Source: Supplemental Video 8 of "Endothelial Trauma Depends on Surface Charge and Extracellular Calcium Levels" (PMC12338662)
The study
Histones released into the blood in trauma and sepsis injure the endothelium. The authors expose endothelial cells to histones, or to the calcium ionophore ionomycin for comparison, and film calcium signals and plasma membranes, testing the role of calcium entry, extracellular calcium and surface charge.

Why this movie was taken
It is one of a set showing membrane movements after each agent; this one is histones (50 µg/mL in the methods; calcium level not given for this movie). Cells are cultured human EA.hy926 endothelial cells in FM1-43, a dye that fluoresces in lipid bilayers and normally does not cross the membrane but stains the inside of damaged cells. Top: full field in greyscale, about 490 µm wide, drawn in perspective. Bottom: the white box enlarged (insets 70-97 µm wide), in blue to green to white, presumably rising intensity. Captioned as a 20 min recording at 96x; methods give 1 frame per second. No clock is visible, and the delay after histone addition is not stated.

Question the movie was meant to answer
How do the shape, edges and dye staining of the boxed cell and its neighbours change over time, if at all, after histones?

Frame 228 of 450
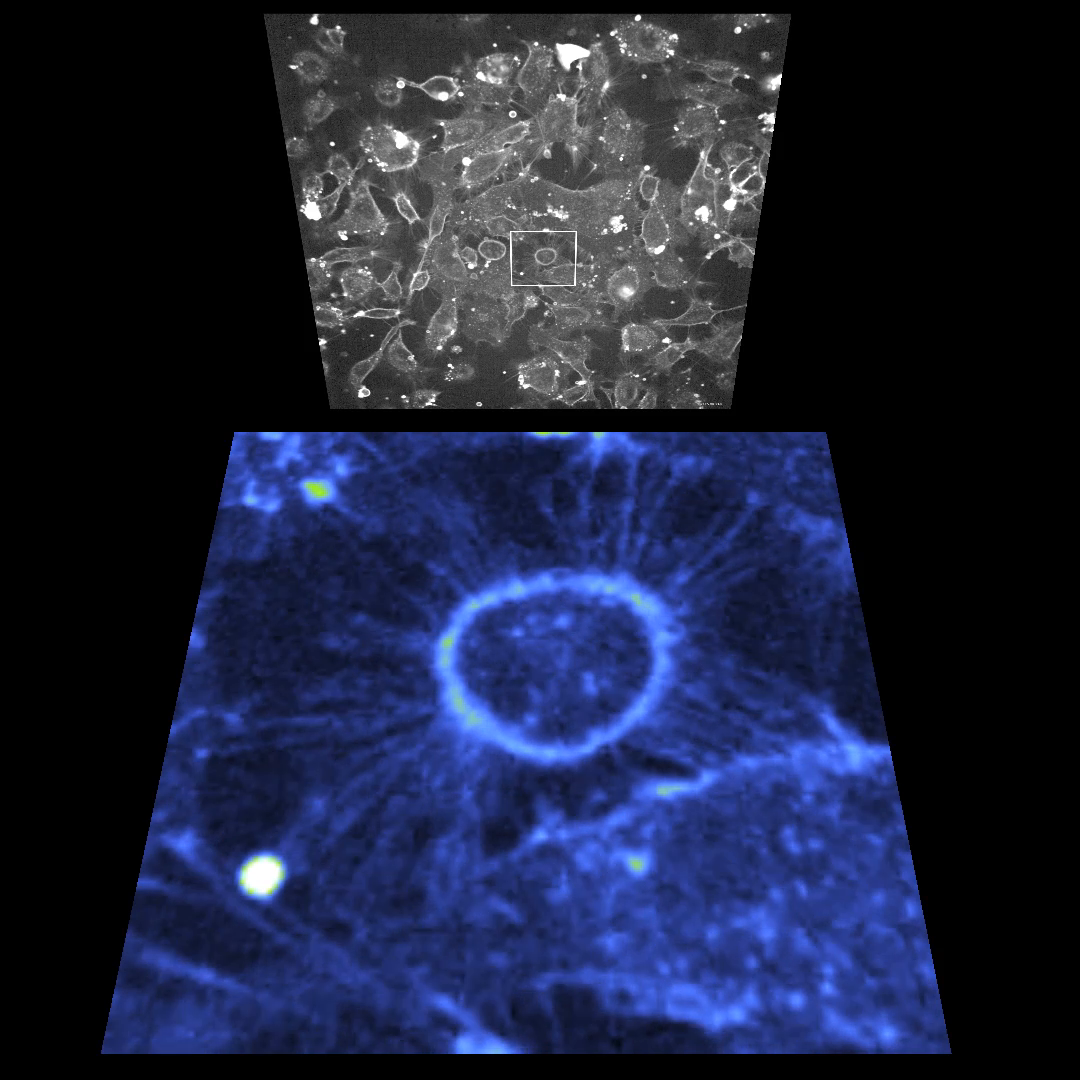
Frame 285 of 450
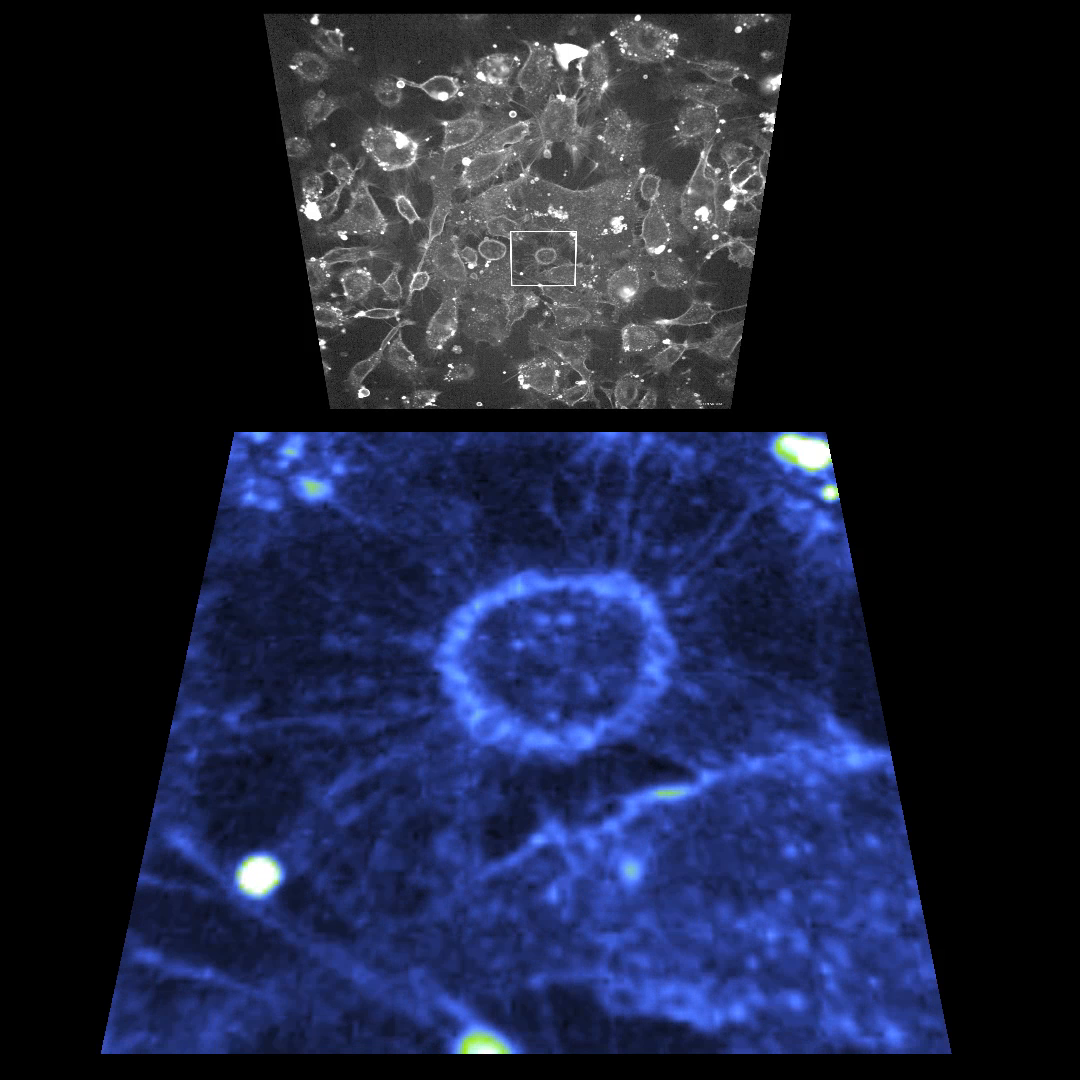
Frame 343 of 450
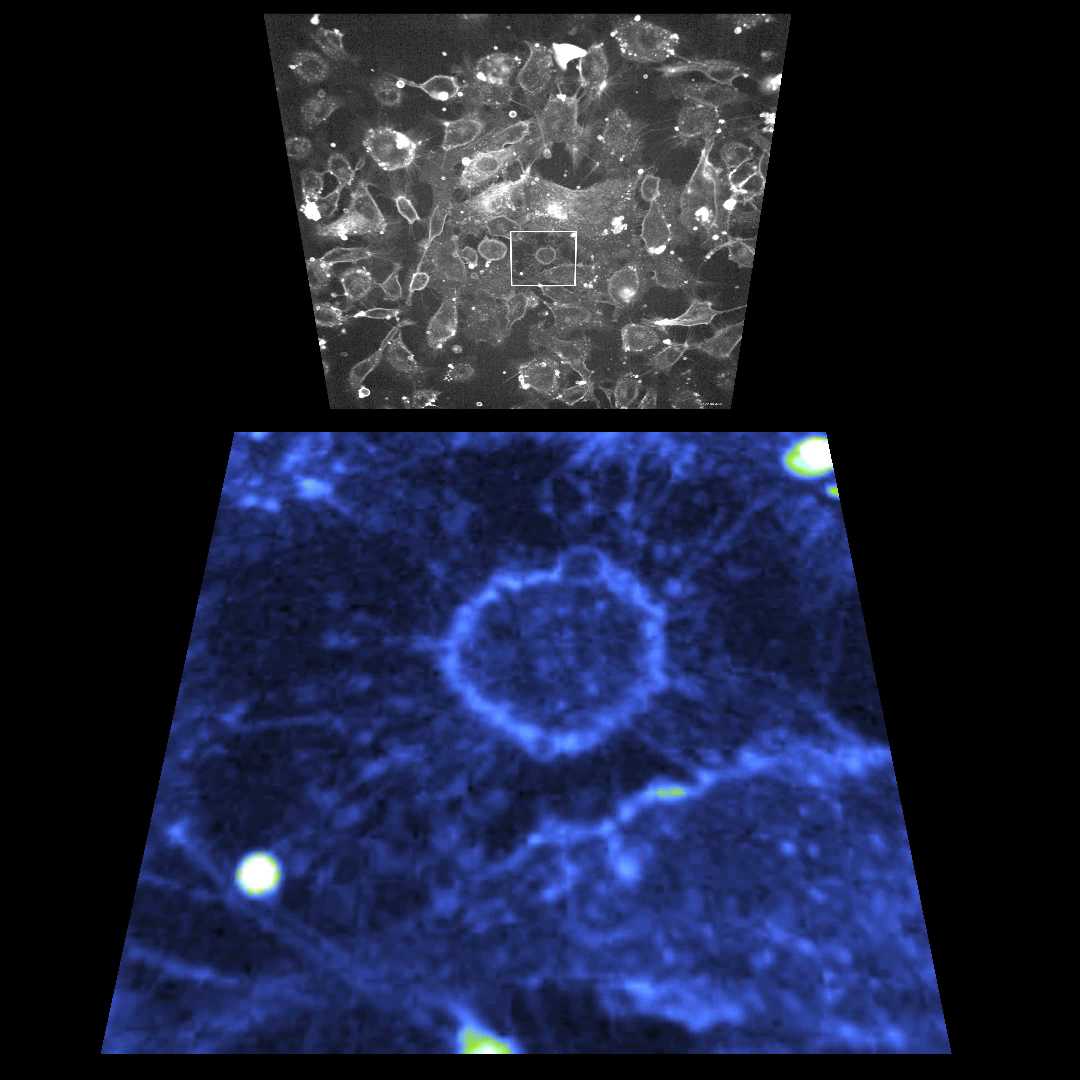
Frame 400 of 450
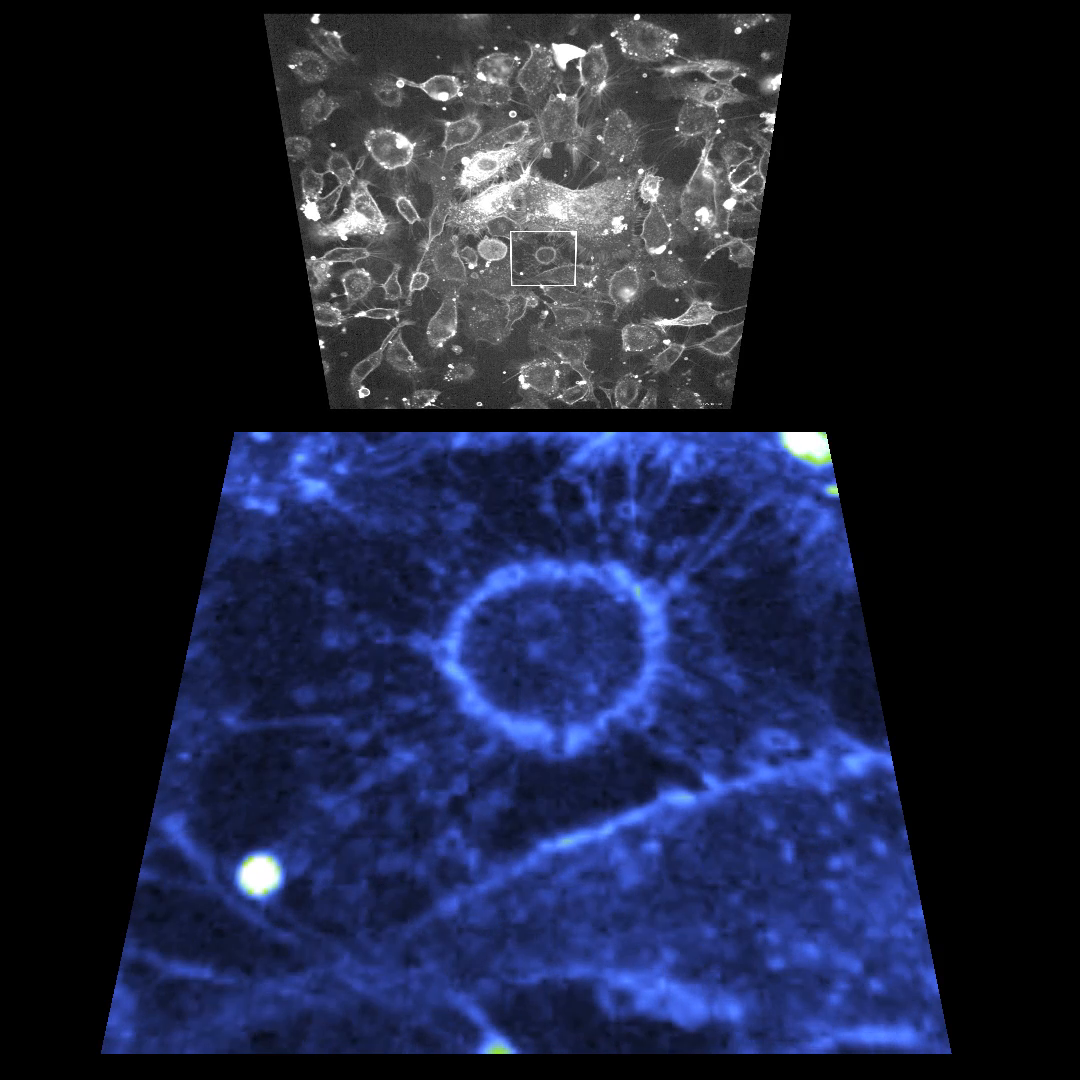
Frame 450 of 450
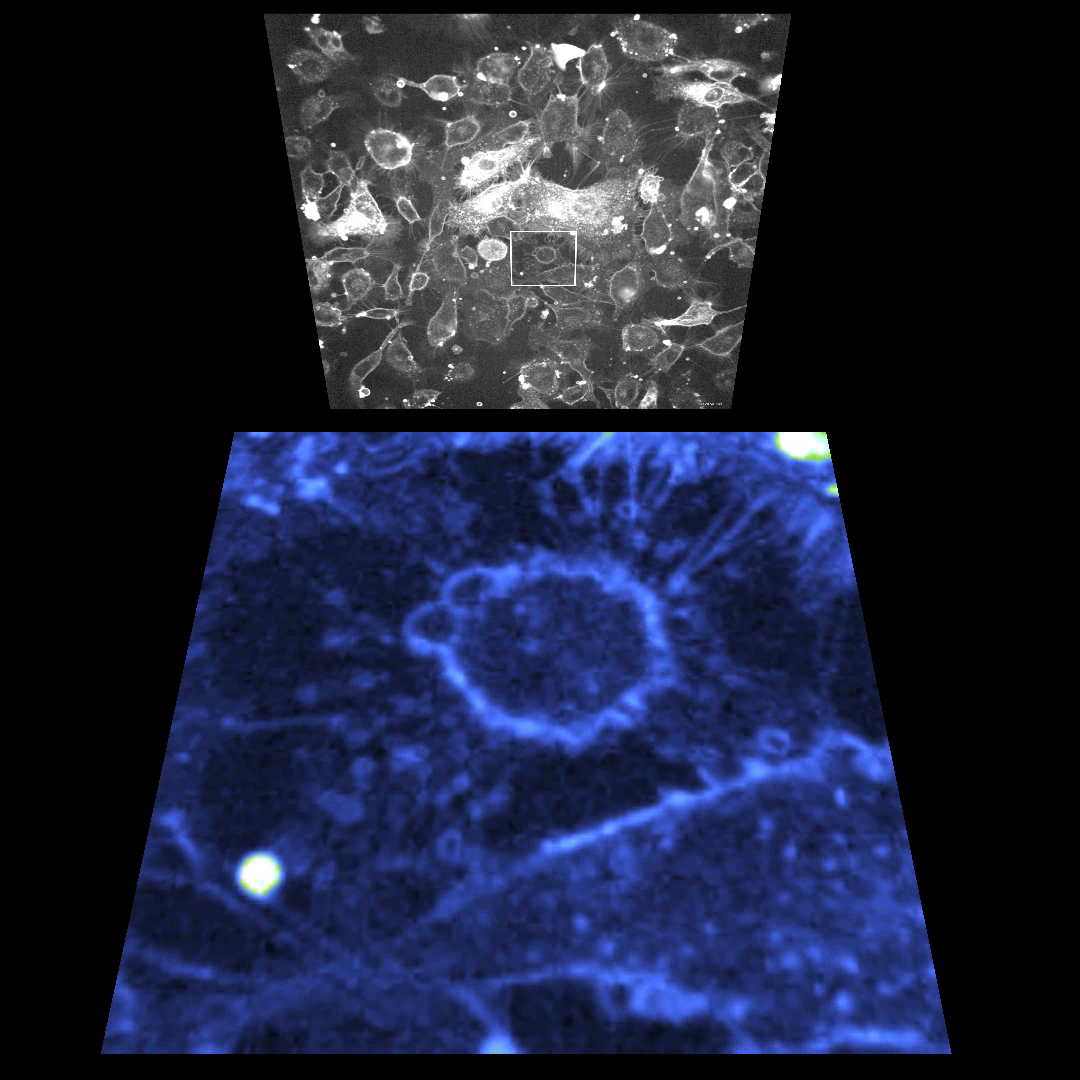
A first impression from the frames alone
Radial retraction fibres give way to rows of spots and small rings. Seen: fine continuous threads cover this ground up to about frame 171. By about frame 334, and clearly by frames 385 to 450, much of the same area holds discrete spots and small ring-like outlines, some still roughly radial. Known: thin membrane tubes can pearl or fragment, and migrasomes form on retraction fibres. Inference: the fibres left behind may break into vesicles within about 10-20 min, giving a route for histone-injured endothelium to shed membrane without lysing. A focus change could exaggerate the effect, but rings with dim centres are harder to explain by blur alone.

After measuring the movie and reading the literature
Threads left by one shrinking cell turn spotty
As one blood-vessel lining cell exposed to histones shrank and rounded up, many of the thin membrane threads it left behind gave way to anchored spots lying along their former tracks, and two of the 32 spots measured could be fitted as small hollow rings about 1.5 µm across.

The tests that would settle this (refocusing, a migrasome marker, untreated rounding cells) cannot be run on these files. What follows rests on one cell.

As the boxed endothelial cell rounds up after histones, it leaves a fan of membrane threads. The first reader said many later give way to rows of spots and small rings. The pixels agree. After perspective removal and frame averaging, continuous radial threads at frames 120-200 become spots by 330-445 in three areas. Radial order falls in all three (lower left from 0.50 to 0.04) while a spread neighbour and empty ground change little. Spot number clearly rises only at lower left, about twofold; it is nearly flat at left and rises then partly falls at upper right. Conversion is partial and gradual.

The spots belong to the thread tracks. Thirty-two late spots sit on radial ridges present at frame 171 (0 of 2000 random draws as high), become rounder, and shift by a median of 1.7 pixels, about 0.16 µm, over the last 90 frames, though a tenth move 0.5 µm or more. Two were fitted as rings about 1.5 µm across. Settled debris would not do this.

Other results cut against a simple story. Spot sites were already slightly spot-like at frame 171. Many threads dimmed by frame 250, and threads of other cells that stayed threads dimmed as much. Focus or background drifts near frames 220-300, and faint blobs rise even in empty ground. Crisp threads beside crisp rings late on argue that focus is not the main cause.

The best reading, about 70%, is local swelling and partial break-up of retraction fibres. Migrasomes form this way, and osmotic swelling bulges such fibres. Migrasome identity is only a resemblance, and shedding is not seen: the swellings stay anchored.

The effect is patchy. In Video 9, apparently the same field, one thread beads and breaks while other bundles persist; a fan in Video 7 stays continuous. Ionomycin filopodia did not clearly do it. Without untreated cells a role of histones cannot be judged.

The paper shows this cell in Fig. 4 as rounding, describes retraction fibres and vesicle release separately, and counts about a hundredfold more particles in the medium, but nothing read there links fibres to vesicles. Searches found no matching report. It is a new setting for a known process, of modest interest.

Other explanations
1. Threads fade or retract and unmask adhesion remnants or swellings already there: about 20%. For: spot sites spot-like at frame 171; threads dim by 250. Against: spots brighten, round up, two become hollow.
2. Focus or background drift as main cause: about 8%. For: relative gradient dips at frames 220-300 and recovers; dark ground brightens 92 to 112 near frame 220; blobs also rise in empty ground; control threads lose curvature. Against: at frames 380-445 crisp threads and rings lie side by side. It probably affects the apparent timing; no refocus exists to test it.
3. Settled debris: about 2%. Against: spots lie on earlier ridges (0 of 2000 random draws as high) and median drift is 1.7 px.
4. Dye uptake lighting up old fragments: unlikely. Lower-left mean brightness 170 at frame 160, 157 at 430.
5. Display: 36 near-identical consecutive frames and strong frame noise; the change survives averaging.

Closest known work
Nearest: PMC9950420 (opened). Migrasomes form by local swelling of retraction fibres in two steps, tension-driven in a model system, then tetraspanin 4 stabilised; swellings survive tube rupture and reach several µm. Same: swellings on retraction fibres, micron size, tube loss. Differs: labelled cells and pulled tubes, no histones or injury.
PMC11900186 (opened). Hypotonic medium makes micron-scale bulges on smooth retraction fibres in tens of seconds, over 80% at junctions, gone in 3-5 min. Differs: here slower and lasting; junction preference not measured.
PMC5674152 (opening only): fibres break and migrasomes detach.
Left as new: only the setting, a histone-exposed endothelial cell that rounds up in place. Four searches touching endothelial, histone or fibre break-up gave no matching report; they cover titles and abstracts of open papers only.

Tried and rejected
Debris settling rejected by position and drift. Focus alone judged insufficient because sharp threads and rings coexist, but drift is present and not fully excluded. Loss of curvature at early thread pixels dropped as evidence because control threads lose as much. Blob count did not discriminate in the left gap. Kymographs on five lines not relied on: the search 5 px to each side can mix neighbouring threads. Growth of ring diameter not claimed: the ring finder gave false fits at its search limit before the rings formed.

